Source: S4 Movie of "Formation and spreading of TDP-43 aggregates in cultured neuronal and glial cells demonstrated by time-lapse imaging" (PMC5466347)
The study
The authors differentiate a rat neural stem cell line (1464R, from adult brainstem) into neurons and glia with retinoic acid, use adenoviruses to make them express fluorescently tagged human TDP-43, a DNA/RNA-binding protein linked to ALS and frontotemporal lobar degeneration, and follow the protein and the cells by live imaging, with or without blocking the proteasome.

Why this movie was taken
It follows two forms of TDP-43 in the same cells. Neurons derived from the 1464RTBB3pSirius line carry EGFP-tagged full-length wild-type TDP-43 (green) and DsRed-tagged C-terminal fragment, residues 208-414 (red); yellow/orange is overlap. The proteasome inhibitor MG-132 (0.5 µM) was added just before imaging. The blue neuronal marker Sirius was captured only once, before the time-lapse. Single panel; the grey background appears to be transmitted light (not described in the paper). Deconvolved wide-field-type fluorescence images (DeltaVision), one every 15 min; the printed clock runs from 0 to 60 h. Scale bar 15 µm.

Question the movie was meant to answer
Where are the full-length protein and the C-terminal fragment over time under proteasome inhibition, do their distributions differ, and what happens to the cells?

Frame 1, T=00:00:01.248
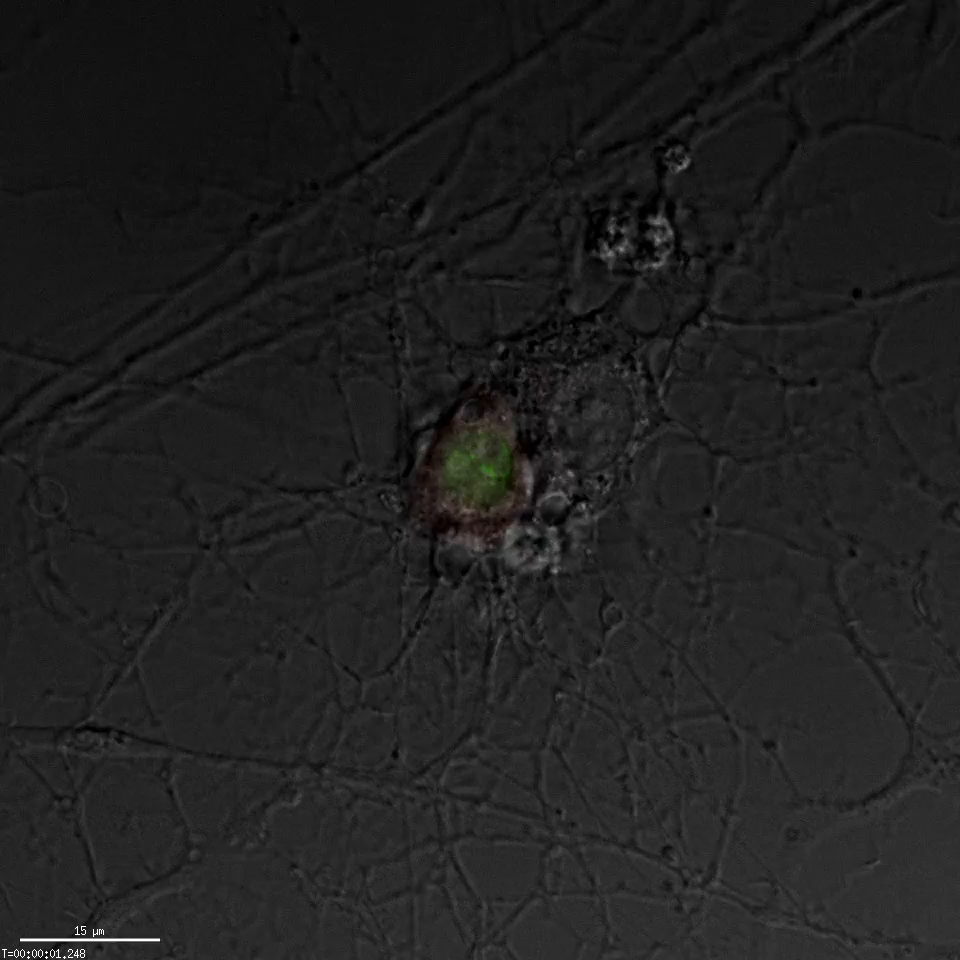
One neuron here is making two forms of TDP-43, and they already occupy different compartments. Full-length TDP-43 normally shuttles between nucleus and cytoplasm but stays mostly nuclear, held there by its nuclear localization signal and by binding RNA, whose splicing and stability it regulates. The EGFP-tagged full-length protein fits this: it fills the nucleus unevenly, with dimmer patches that may be nucleoli. The DsRed-tagged 208-414 fragment lacks the localization signal and the first RNA-recognition motif, but keeps the aggregation-prone C-terminal domain. It lies in the cytoplasm around the nucleus, somewhat grainy, with no large inclusion yet.

The neuron sits among a dense mesh of neurites, whose owners cannot be traced, and against a larger, flatter cell with a clear nucleus and little or no tagged protein. That cell offers a partial comparison, since it receives the drug too. The refractile clumps nearby are probably remains of cells that died earlier.

Proteasomes normally degrade misfolded and surplus proteins, including TDP-43 fragments. MG-132 has just been added, so this is effectively the baseline: an intact soma with the two forms largely separate. The experiment asks whether blocked clearance makes the fragment build up or aggregate, whether full-length protein leaves the nucleus or joins it, and whether the neuron survives.

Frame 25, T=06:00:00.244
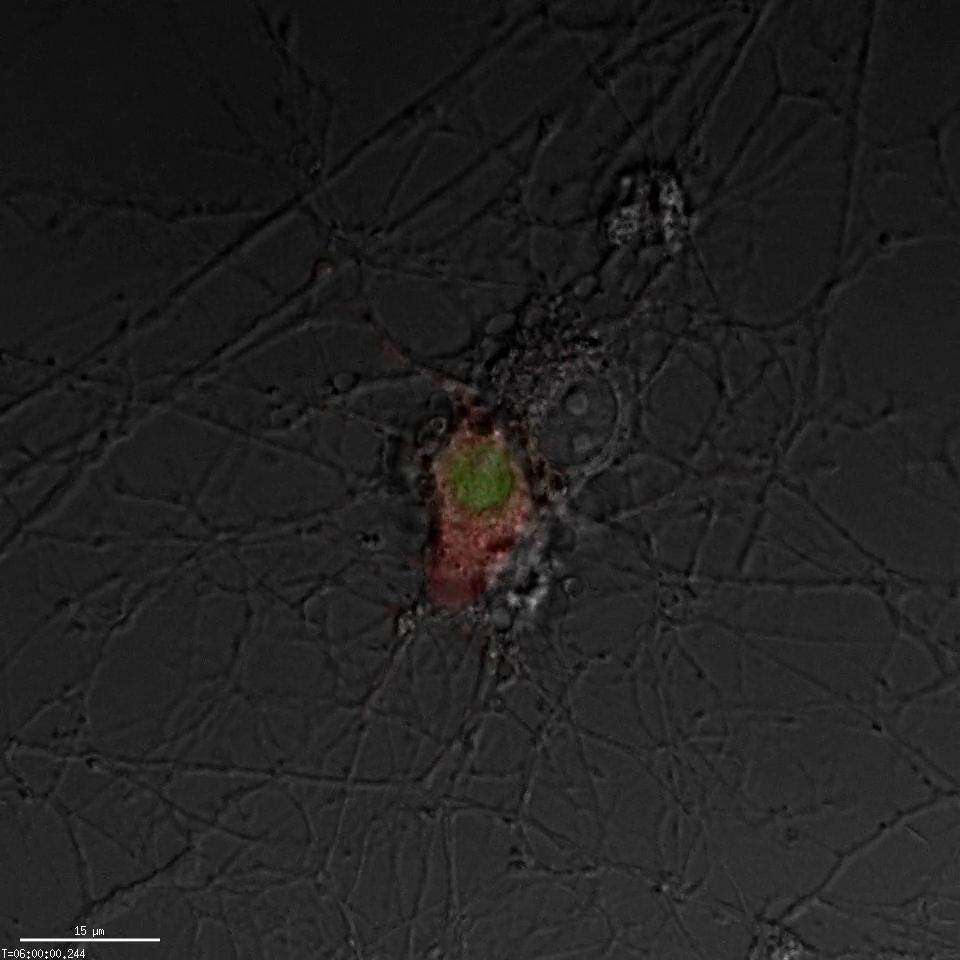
The neuron is accumulating the C-terminal fragment faster than it clears it. Over six hours DsRed signal rises steadily through the cytoplasm, most strongly in the part of the soma that lengthens away from the nucleus. Blocked proteasomal degradation would produce this, but continuing adenoviral expression and DsRed maturation could contribute, and there is no untreated cell here to separate them. The fragment remains diffuse to finely granular, with no large inclusion, so accumulation is running ahead of any visible coarse aggregation.

Full-length TDP-43 remains concentrated in the nucleus, so retention there still largely works. The orange rim just outside the nucleus suggests that some full-length protein overlaps the fragment, although out-of-focus nuclear light could add to it.

The neuron is still remodelling: a fragment-containing process emerges at the soma's apex by about three hours and is much longer by six, through growth, filling of an existing neurite, or both. The neighbouring cell keeps an intact nucleus with clear nucleoli, so the drug has not yet caused obvious general toxicity.

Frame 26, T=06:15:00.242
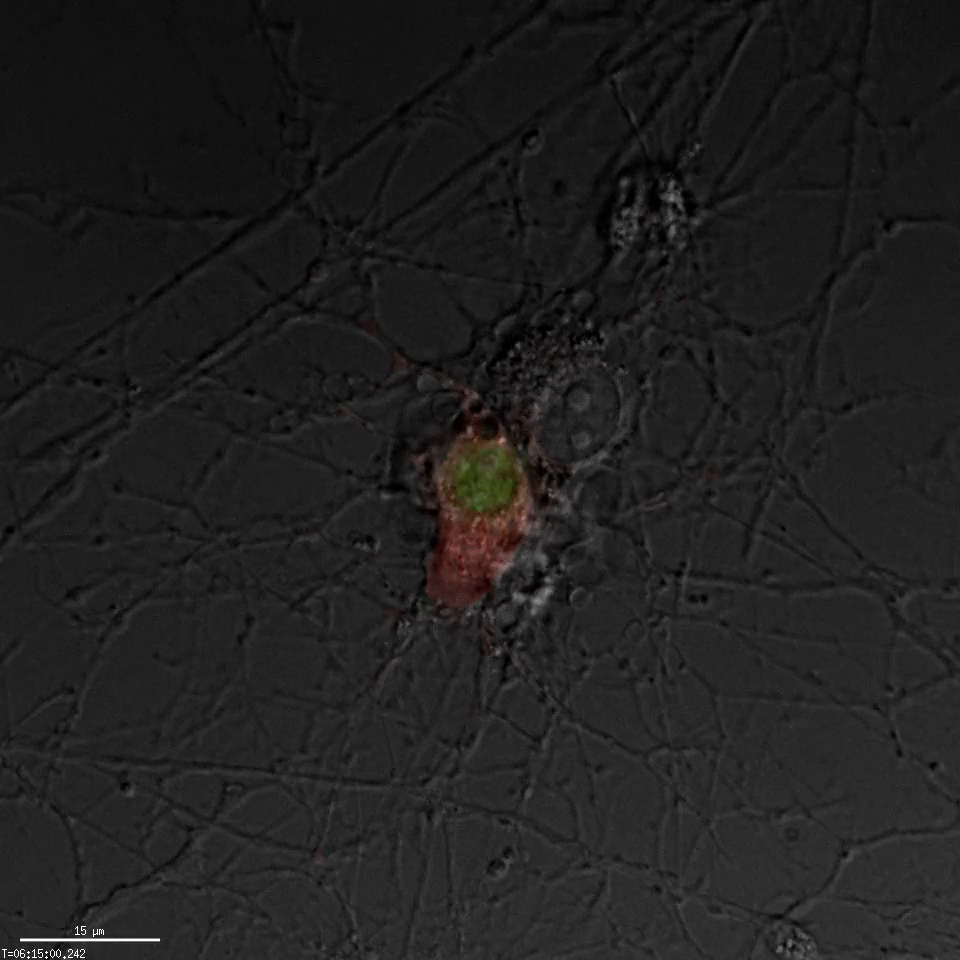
Over these 15 minutes the neuron holds its two TDP-43 pools apart with no clear change. Full-length protein stays concentrated in the nucleus, and the fragment still fills the cytoplasm as a diffuse to finely granular pool without a large inclusion. Any aggregation is therefore either too fine to resolve here or has not begun. An interval this short cannot show whether the fragment's slow accumulation is continuing.

The apical process looks different: its fragment signal, more continuous along the shaft before, now sits mainly near the base and in small angular patches farther out, joined by a fainter stretch. Cytoplasm moving along the process, or the process thinning between attachment points, could produce this, but so could a slight focus shift, so it is not yet evidence of retraction or beading degeneration. The soma remains intact, and the neighbouring cell still has a clear nucleus and nucleoli, so neither shows overt death.

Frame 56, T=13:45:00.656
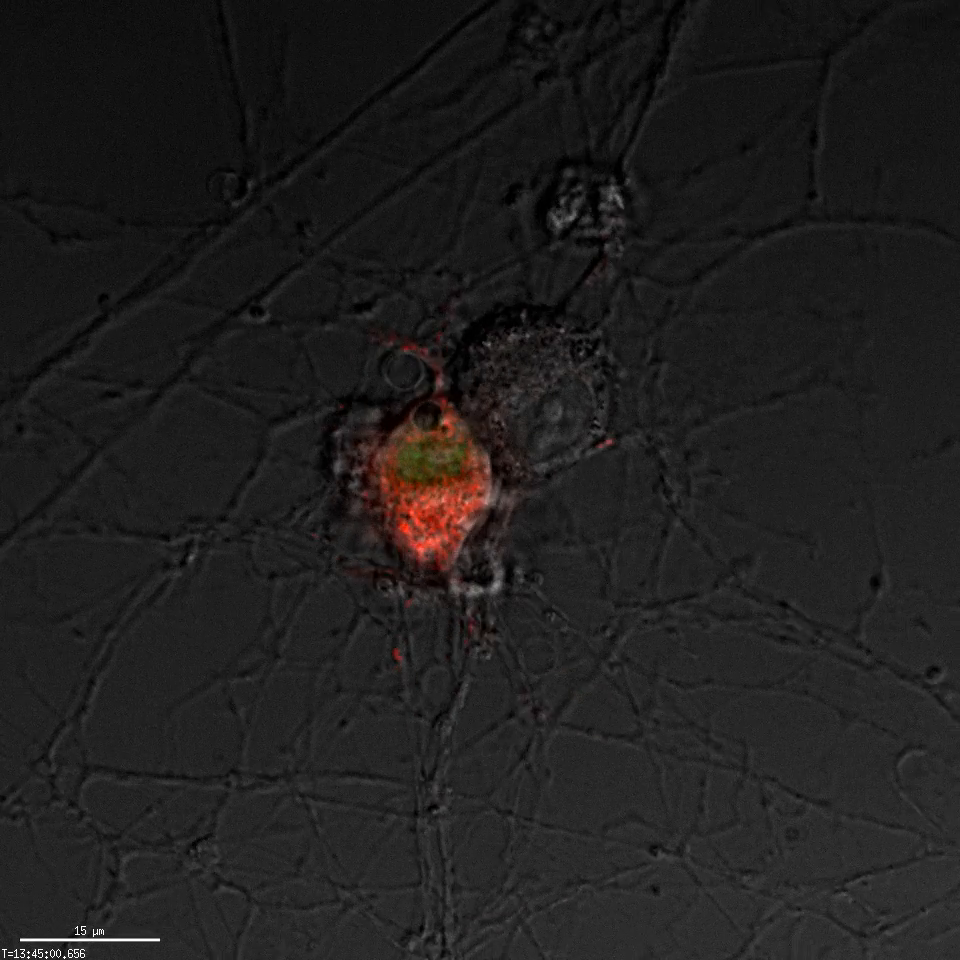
The neuron's C-terminal fragment has moved from steady build-up to coarse condensation. DsRed signal keeps climbing, and from about 10 h the cytoplasm beyond the nucleus breaks into bright, irregular clumps with dark gaps that probably mark excluded organelles or vacuoles; its unevenness roughly doubles by 12:30. With proteasomes blocked, rising concentration probably favours self-association through the fragment's C-terminal domain. Packing between swollen organelles could look similar, and no single large inclusion has formed.

Full-length TDP-43 stays mainly nuclear, its signal there only about a tenth dimmer than at 6 h. From about 11-13 h, however, faint EGFP appears among the fragment far from the nucleus. It exceeds the constant small proportion of the DsRed signal seen until 10 h, so a little full-length protein is probably starting to collect in the cytoplasm. The nucleus flattens into a transverse band as the soma shortens and rounds and a vacuole-like body enlarges at its apex. Crowding may deform the nucleus, which suggests stress but not yet death.

The apical process persists and brightens, arguing against its degeneration at 6 h; fragment patches also brighten in nearby neurites, whose owner is uncertain. The neighbouring cell still has a nucleus and visible nucleolus.

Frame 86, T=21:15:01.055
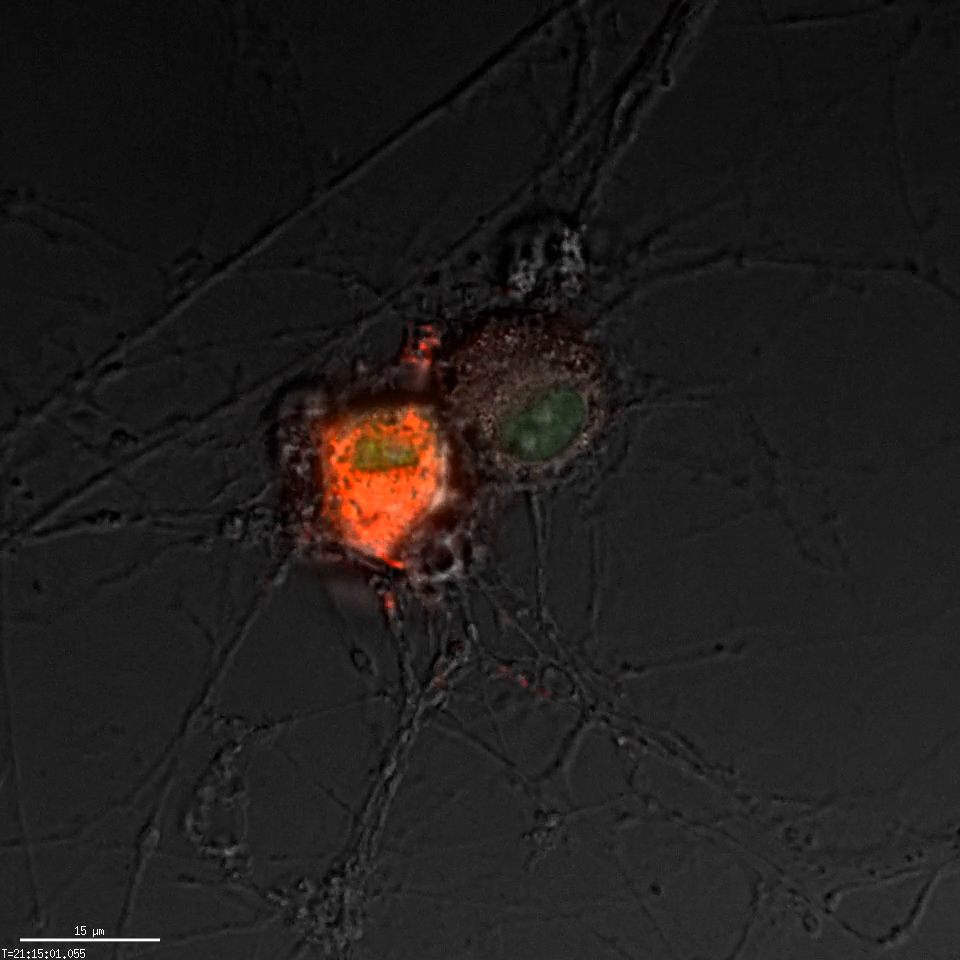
The neuron keeps accumulating the C-terminal fragment, and full-length TDP-43 is now joining it in the cytoplasm. DsRed signal fills almost the whole soma, including around the nucleus, leaving only small dark gaps. No discrete inclusion stands out, but about 40% of the soma interior now reaches the display's ceiling, so the apparent smoothing of the earlier clumps cannot show whether they dispersed.

Cytoplasmic EGFP strengthens steadily through this interval, about doubling relative to DsRed where the display is not saturated. Bleed-through should stay proportional to DsRed, so it cannot explain this alone. Nuclear EGFP also brightens, although the nucleus looks smaller and less distinct, so the nucleus is not simply emptying. Newly made or undegraded protein collecting in the cytoplasm, or being trapped there by fragment, fits better; TDP-43 can also leave nuclei by diffusion in other cells [PMC5935693]. The soma becomes angular, its apical vacuole is lost by about 19 h, and the apical process shortens and thickens, which suggests mounting stress.

The neighbour switches from apparently non-expressing to carrying full-length protein in its nucleus from about 15-16 h, with faint granular fragment in its cytoplasm later. Late viral expression or slowed degradation is likelier than transfer between cells. It is therefore no longer a non-expressing comparison, but a lower-expressing one that looks intact.

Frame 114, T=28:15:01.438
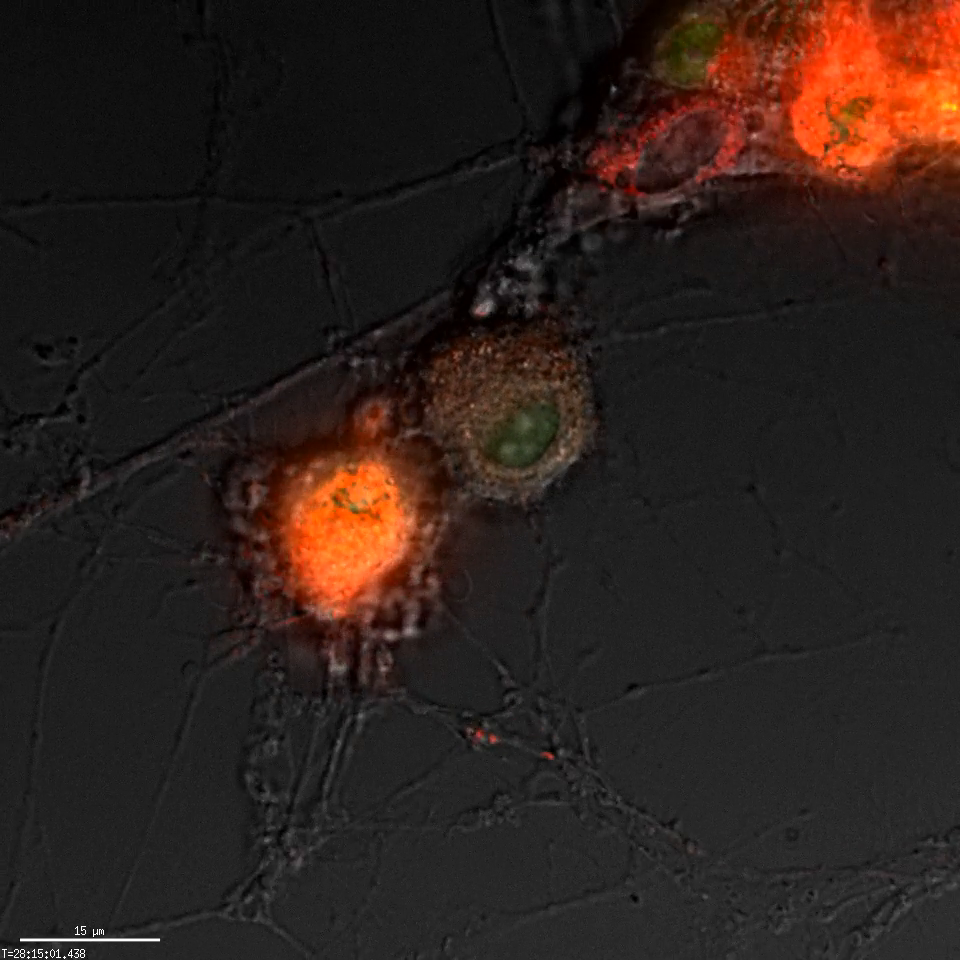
The neuron is losing its two-compartment arrangement as overlap between full-length TDP-43 and the fragment strengthens. EGFP summed over the soma rises by about half, so full-length protein is accumulating as well as spreading. The nuclear area narrows from a band to irregular streaks by about 27-28 h. Redistribution of full-length protein or collapse of the nucleus could explain this, but out-of-focus haze from the bright, rounding soma could hide nuclear signal, and display saturation makes the cytoplasm look more uniform than it may be. The soma loses its angles and the fragment-filled protrusion beside the neighbour becomes a rounded stub, probably as adhesion and cytoskeletal support fail; rupture is not visible.

The lower-expressing neighbour gains granular fragment around a still distinct nucleus containing full-length protein, consistent with slower progression at lower load.

From about 25 h, other expressing cells enter along a neurite bundle, probably pulled by tension or migrating. One heavily loaded cell has similar nuclear streaks. Another carries fragment around a nucleus without evident full-length protein, so the fragment's cytoplasmic location does not require abundant tagged full-length protein. A third, in view by about 27:45, keeps full-length protein in a distinct nucleus beside a bright fragment mass, so a large load need not erase the separation.

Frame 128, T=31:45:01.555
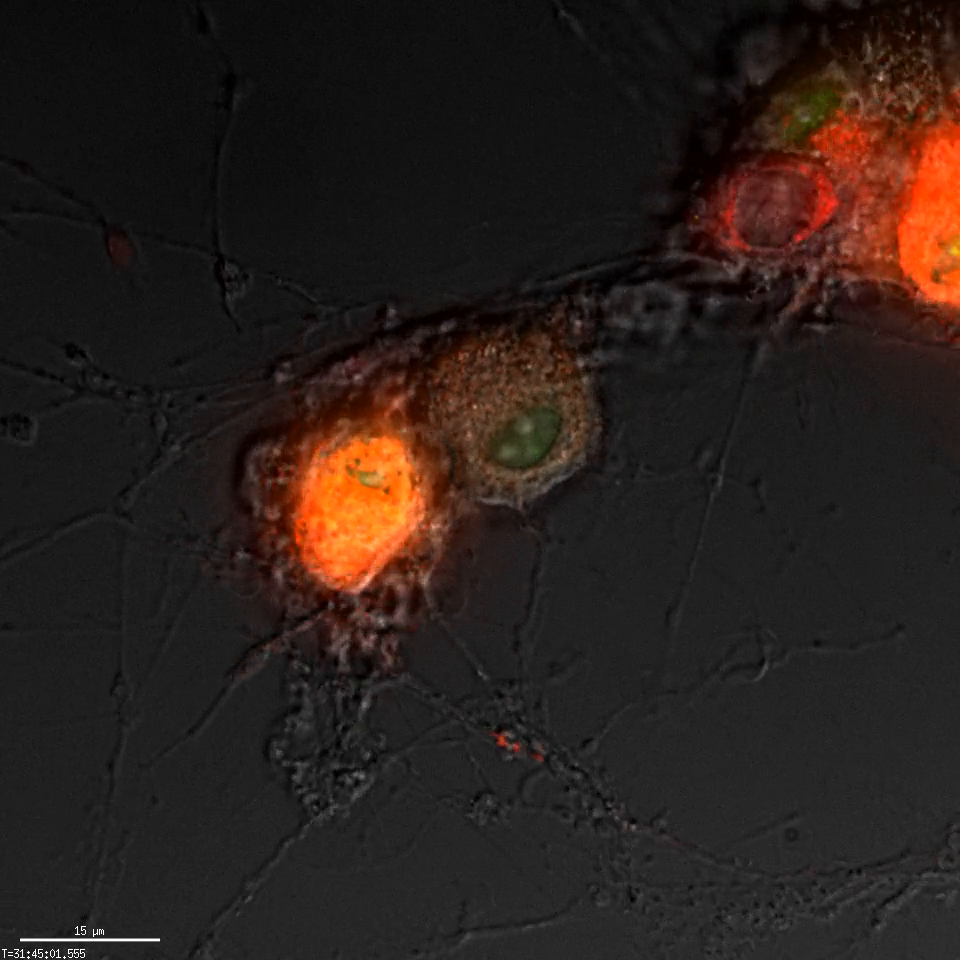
The cells are losing attachments and being rearranged by tension while the heavily loaded neuron persists. The neurite bundle above it draws in from its far side, slowly until about 30 h, then roughly 15 µm in half an hour, until its fragment-containing end lies against the soma. Detachment followed by contraction would explain this better than growth. The expressing cluster moves away from the neighbour, so the bundle's earlier slant was probably set by opposing pulls. In the cluster, the fragment-only cell rounds its elongated nucleus and gathers fragment into a tighter perinuclear ring, perhaps as stretch is relieved.

In the neuron, overlap of full-length protein with fragment remains strong and only a small irregular nuclear remnant is distinguishable. The stub beside the neighbour is no longer distinct, yet the soma keeps its signal, giving no sign of membrane rupture. Neurites beneath it collapse into a refractile tangle, whose ownership is unclear.

The lower-expressing neighbour keeps full-length protein in a well-defined nucleus amid granular cytoplasmic fragment, so prolonged drug exposure alone has not disrupted its nuclear retention.

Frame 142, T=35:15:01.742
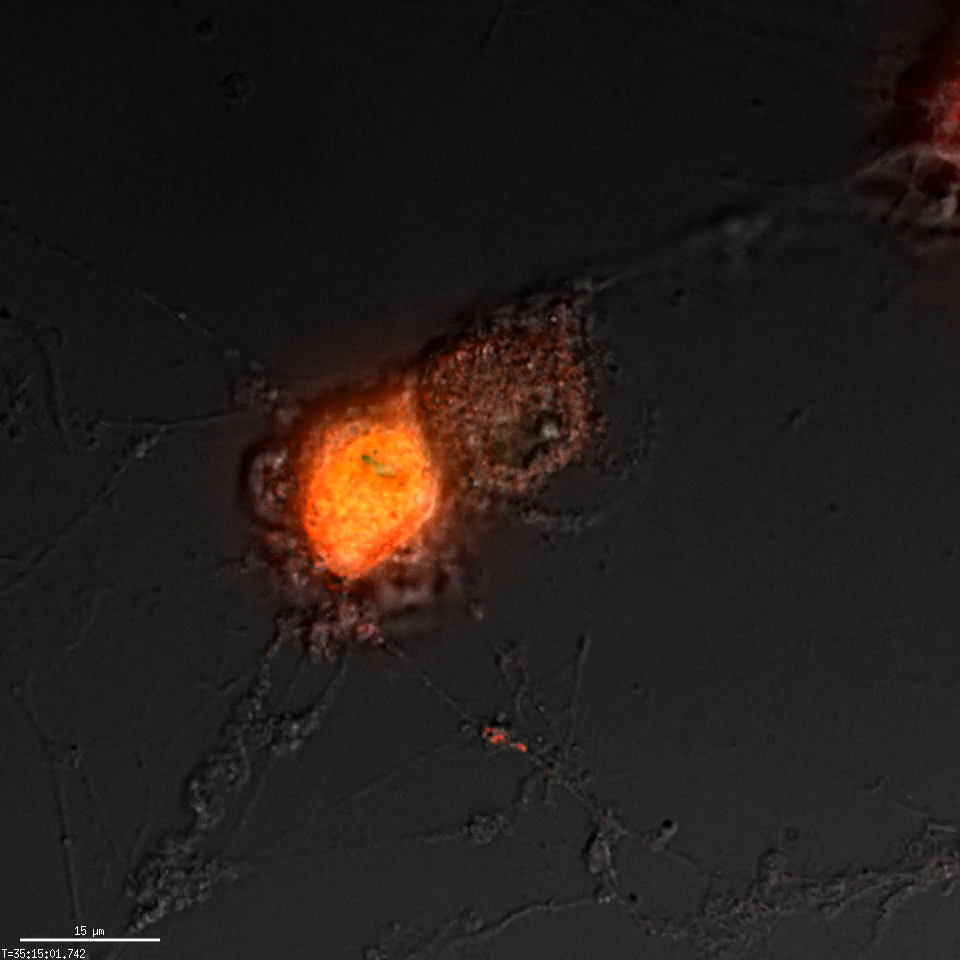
The lower-expressing neighbour appears to die in this interval, so the slower progression I inferred from its lower load did not protect it. A pale lobe of membrane bulges from its free edge from about 33:00 and balloons at 34:00; by 34:15 it has collapsed to debris and the nucleus is a shrunken, refractile remnant with little EGFP. DsRed does not fall. Swelling, then membrane failure with leakage of soluble full-length protein, fits best. In a companion movie with the two tags swapped, a dying cell likewise bulges and loses nearly all its nuclear full-length protein but keeps its fragment, which argues against EGFP quenching as the main cause. The granular fragment left here is therefore probably aggregated or organelle-bound.

The heavily loaded neuron keeps its strong overlap and tiny nuclear remnant. Since insoluble protein can outlast membrane failure, retained signal alone does not prove it is alive.

In the departing cluster, the fragment-only cell loses its perinuclear ring around 33:30 as fragment signal covers the nuclear area, through nuclear-barrier failure or overlying cytoplasm. The cluster is then drawn almost out of view, and many fine neurites fragment or detach, so the supporting network is failing too.

